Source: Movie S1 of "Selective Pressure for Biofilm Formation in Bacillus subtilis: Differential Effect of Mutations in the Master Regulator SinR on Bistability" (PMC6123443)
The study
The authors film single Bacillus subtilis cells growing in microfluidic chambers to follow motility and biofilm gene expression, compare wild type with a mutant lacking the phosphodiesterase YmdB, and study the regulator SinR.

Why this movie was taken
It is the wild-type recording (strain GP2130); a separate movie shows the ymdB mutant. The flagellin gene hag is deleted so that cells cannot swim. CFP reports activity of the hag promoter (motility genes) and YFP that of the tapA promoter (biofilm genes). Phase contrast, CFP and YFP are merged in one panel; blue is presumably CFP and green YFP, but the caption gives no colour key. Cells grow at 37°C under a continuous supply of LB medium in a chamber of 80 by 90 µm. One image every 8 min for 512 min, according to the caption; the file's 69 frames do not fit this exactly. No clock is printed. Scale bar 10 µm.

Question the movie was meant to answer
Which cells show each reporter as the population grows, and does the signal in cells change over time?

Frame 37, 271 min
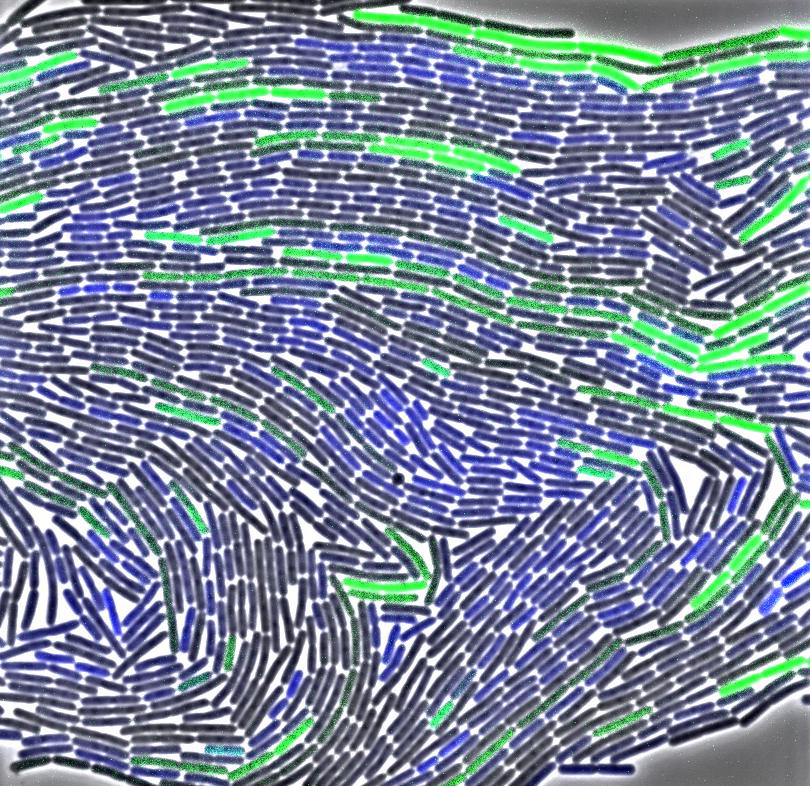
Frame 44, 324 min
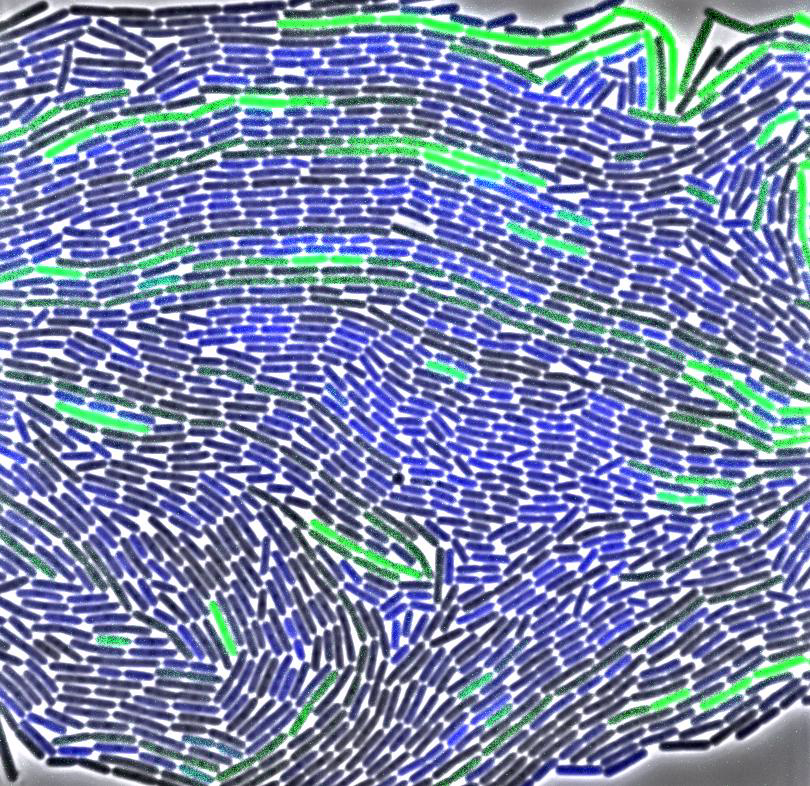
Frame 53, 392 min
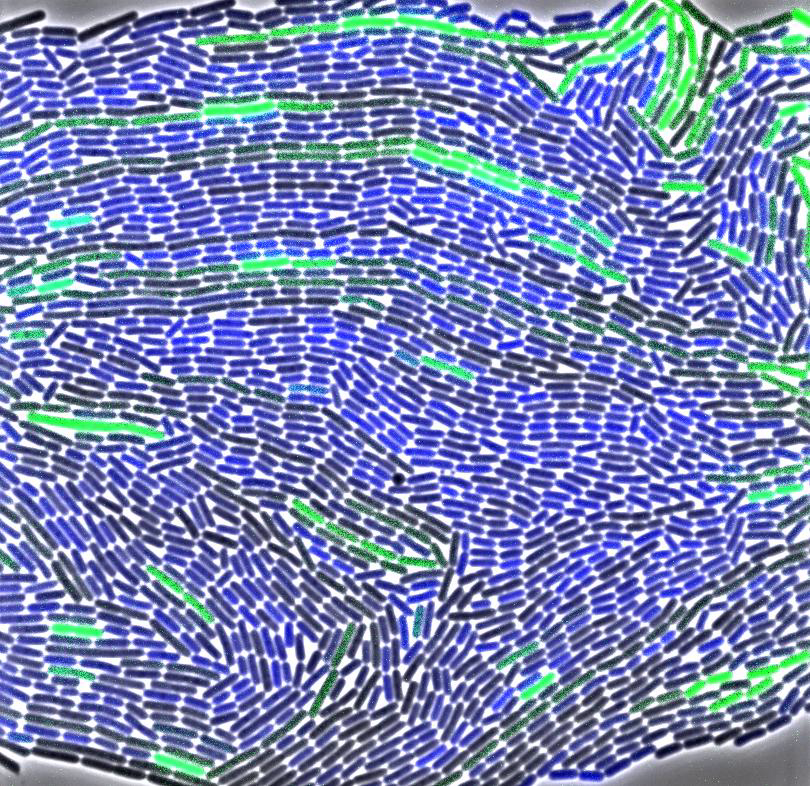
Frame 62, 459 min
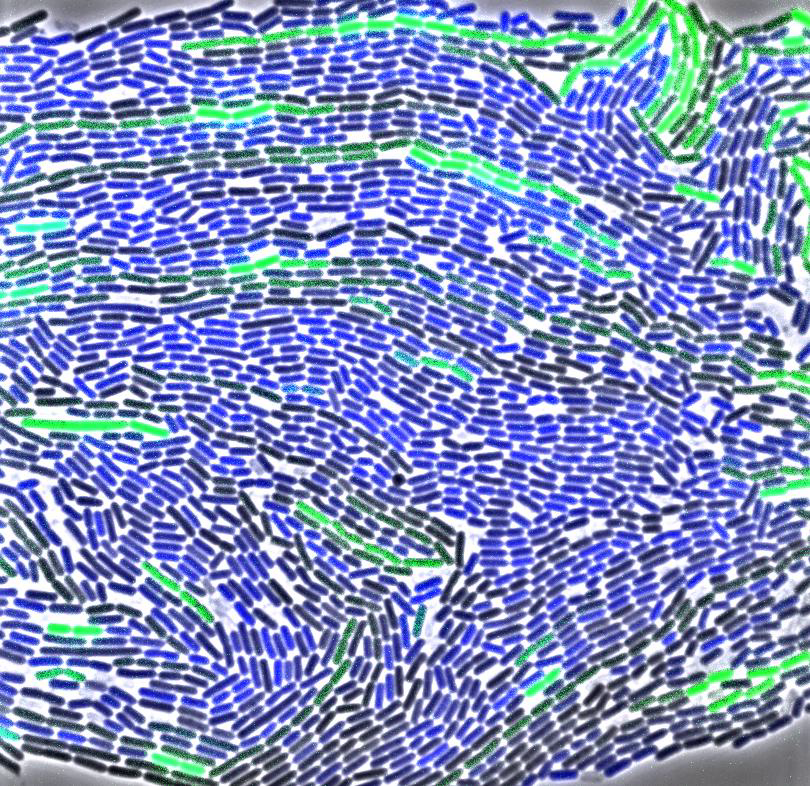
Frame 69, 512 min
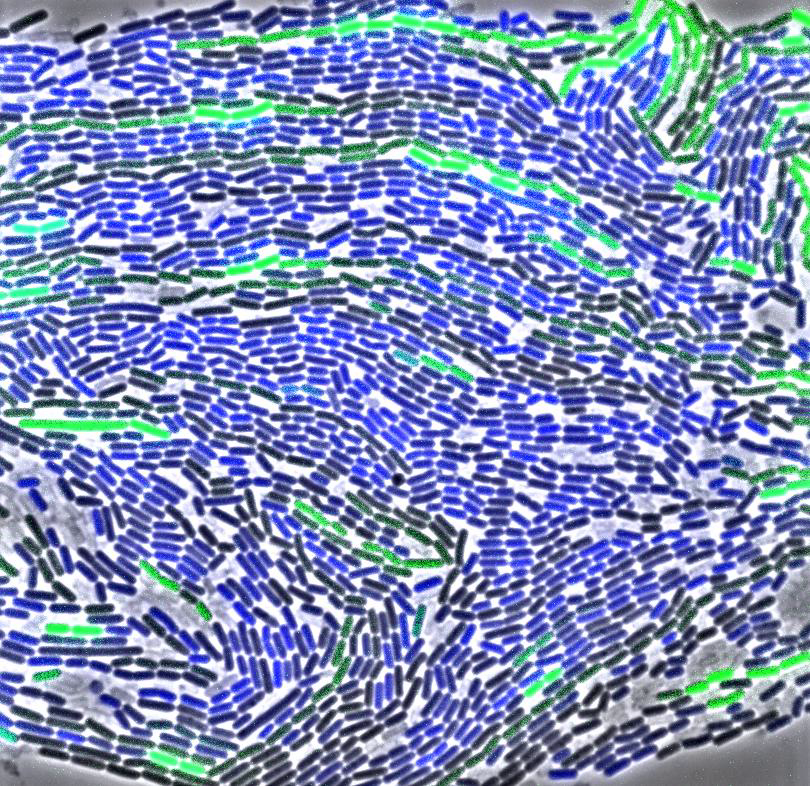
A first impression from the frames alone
Bright tapA cells survive the late die-off better than their neighbours. Seen: after 422 min rods vanish and leave gaps with grainy residue, while nearly all bright tapA chains stay in place, including short ones beside cavities in the lower colony. The earlier counts were 11-13% of other rods lost after 444 min, against one or two of about 140 bright tapA rods. Inference: matrix, toxin immunity, chain attachment or a different autolysin balance could protect them. hag-dark, tapA-dark rods also die, so low SigD autolysin alone fits poorly. Survival would be a benefit of the matrix state within a mixed clonal population that the background does not mention. Position is a partial confound.

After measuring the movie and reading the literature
Biofilm-gene cells burst somewhat less, but not immune
In one crowded bacterial colony that stopped growing, 9 of 155 cells with the biofilm reporter on burst or vanished against 189 of 1367 with it off, but the gap shrinks with local matching and is not significant in one-to-one pairs.

The strictest test does not support the claim: in 148 one-to-one pairs matched for size and place, 9 tapA-on and 15 tapA-off rods were lost (p=0.24). Nor can it be repeated, for there is no second wild-type chamber.

In the last 100 minutes of the movie the packed colony begins to die. Rods turn pale and disappear, leaving gaps with grainy residue. The first reader thought cells with the biofilm (tapA) reporter on were almost exempt. They are not, though they may be somewhat favoured.

I followed 1709 rods from frame 56 to 69 in the phase channel, so that colour did not enter the automatic call of death. After removing neighbours lit by glare, 9 of 155 tapA-on rods were lost against 189 of 1367 tapA-off rods. About a sixth of sampled off calls were slips or unclear, and a few losses in both groups were missed. At least 8 tapA-on rods, four of them very bright, truly burst. 'One or two of about 140' was an undercount.

Position and size are the obvious traps: green chains lie mostly in the upper band, death is heaviest in the lower corners, and small objects are lost more readily. Averaging over nearby tapA-off rods of similar size left ratios of 0.35 to 0.66, with intervals below one. Adding hand-found losses to the on side alone weakened the stratified test to z=-1.4. Brighter cells were no safer. The shortfall is strongest early, 1 loss against 5.6 expected, and weak later, 8 against 11.6, a split made after the fact. Chain sisters are not independent, so nine events count for less than nine.

The cause is untested. The strain derives from 168, a lineage known for defective exopolysaccharide, and off rods closest to tapA-on cells were not spared (29/164), though those slightly farther were (50/460). Lower autolysin activity, cell-bound TasA and toxin immunity all remain open. Cells dark for both reporters died slightly less by one tracker and clearly less when two had to agree, so autolysin is neither shown nor excluded.

The mutant movie shows no such die-off by eye and almost no tapA-on cells. The source text and Figs 1 and 2 do not report late lysis; Fig 3, on the mutant, was not opened. The nearest paper opened shows that tasA mutants die more in colonies. What remains new is a modest, unreplicated difference between isogenic neighbours. Blinded scoring in replicate chambers with a death stain would settle it.

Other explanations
1. Chance plus clustering in one chamber. For: 9 events of 155; paired p=0.24. Against: most stratified intervals exclude 1, though these versions overlap and are not independent tests. About 35%.

2. Position. For: bright chains lie mainly in the upper band; losses are heaviest in the lower corners, 23/83 and 24/88 (the counts are tapA-on and off together). Against: local matching leaves most of the ratio. About 10% as the whole cause.

3. Size or tracking bias. For: segments under 110 px lost 55/189 against 7/137 over 300 px; about a sixth of off calls were slips or unclear; hand scoring of matched pairs narrows the gap. Against: area matching keeps the ratio. Part of the effect.

4. Shared exopolysaccharide shield. Against: GP2130 is a 168 trpC2 derivative, a lineage with a defective epsC by established knowledge not opened here; off rods with centres within 20 px of a tapA-on centre were lost at 29/164 (17.7%). But at 20-40 px it was 50/460 (10.9%), then 82/575 (14.3%) and 28/168 (16.7%), so a weak neighbour effect is not cleanly excluded. Under 5%.

5. Toxin immunity (Skf/Sdp) or cell-bound TasA. Untested, not excluded; no marker in the movie.

6. Green ghosts hiding deaths. Rejected: death was scored in phase and lysed tapA-on rods lose their green.

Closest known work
Nearest opened: PMC7171179 (passages). tasA mutant colonies have about 17-20% dead cells against 3-4% in wild type, also on LB agar (17.9% against 3.9%). Same: matrix-protein state linked to cell survival. Differs: mutants in colonies at 48-72 h; a tapA mutant had near wild-type viability. Left as new: fate of single isogenic neighbours by tapA reporter state in a flow chamber, and only as a modest, unreplicated difference.

PMC13343845 (passages): cannibalism toxins thought to lyse susceptible nonproducers; autoimmunity genes. No per-cell fate by matrix reporter in the passages read.

PMC13729185 (passages): autolysin-dependent lysis of small cells in ytr mutants; proposes lysis-resistant subpopulations. No matrix reporter in the passages read.

PMC6282208 (passages): commentary on the source paper; bet hedging, no lysis.

From memory, not opened: Lopez and colleagues (2009), matrix producers that also make and resist cannibalism toxins. My searches did not return it. It is the expected general precedent.

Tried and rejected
Second tracker with exclusive segment assignment: same direction, but 101 unclaimed segments at frame 58 and about 220 later; on the tapA-on sheet many of its loss calls were rods still visible, so used only as a check. Grainy-residue area as a lysis measure for S2: failed, scoring 2-3% in the mutant where no cavities are visible, so the S2 statement rests on viewing. Brightness dose response: none. CFP as predictor of loss: interval includes zero. Neighbour sparing: no consistent trend with distance. One-to-one pairing: not significant. Hand scoring was not blind to colour.

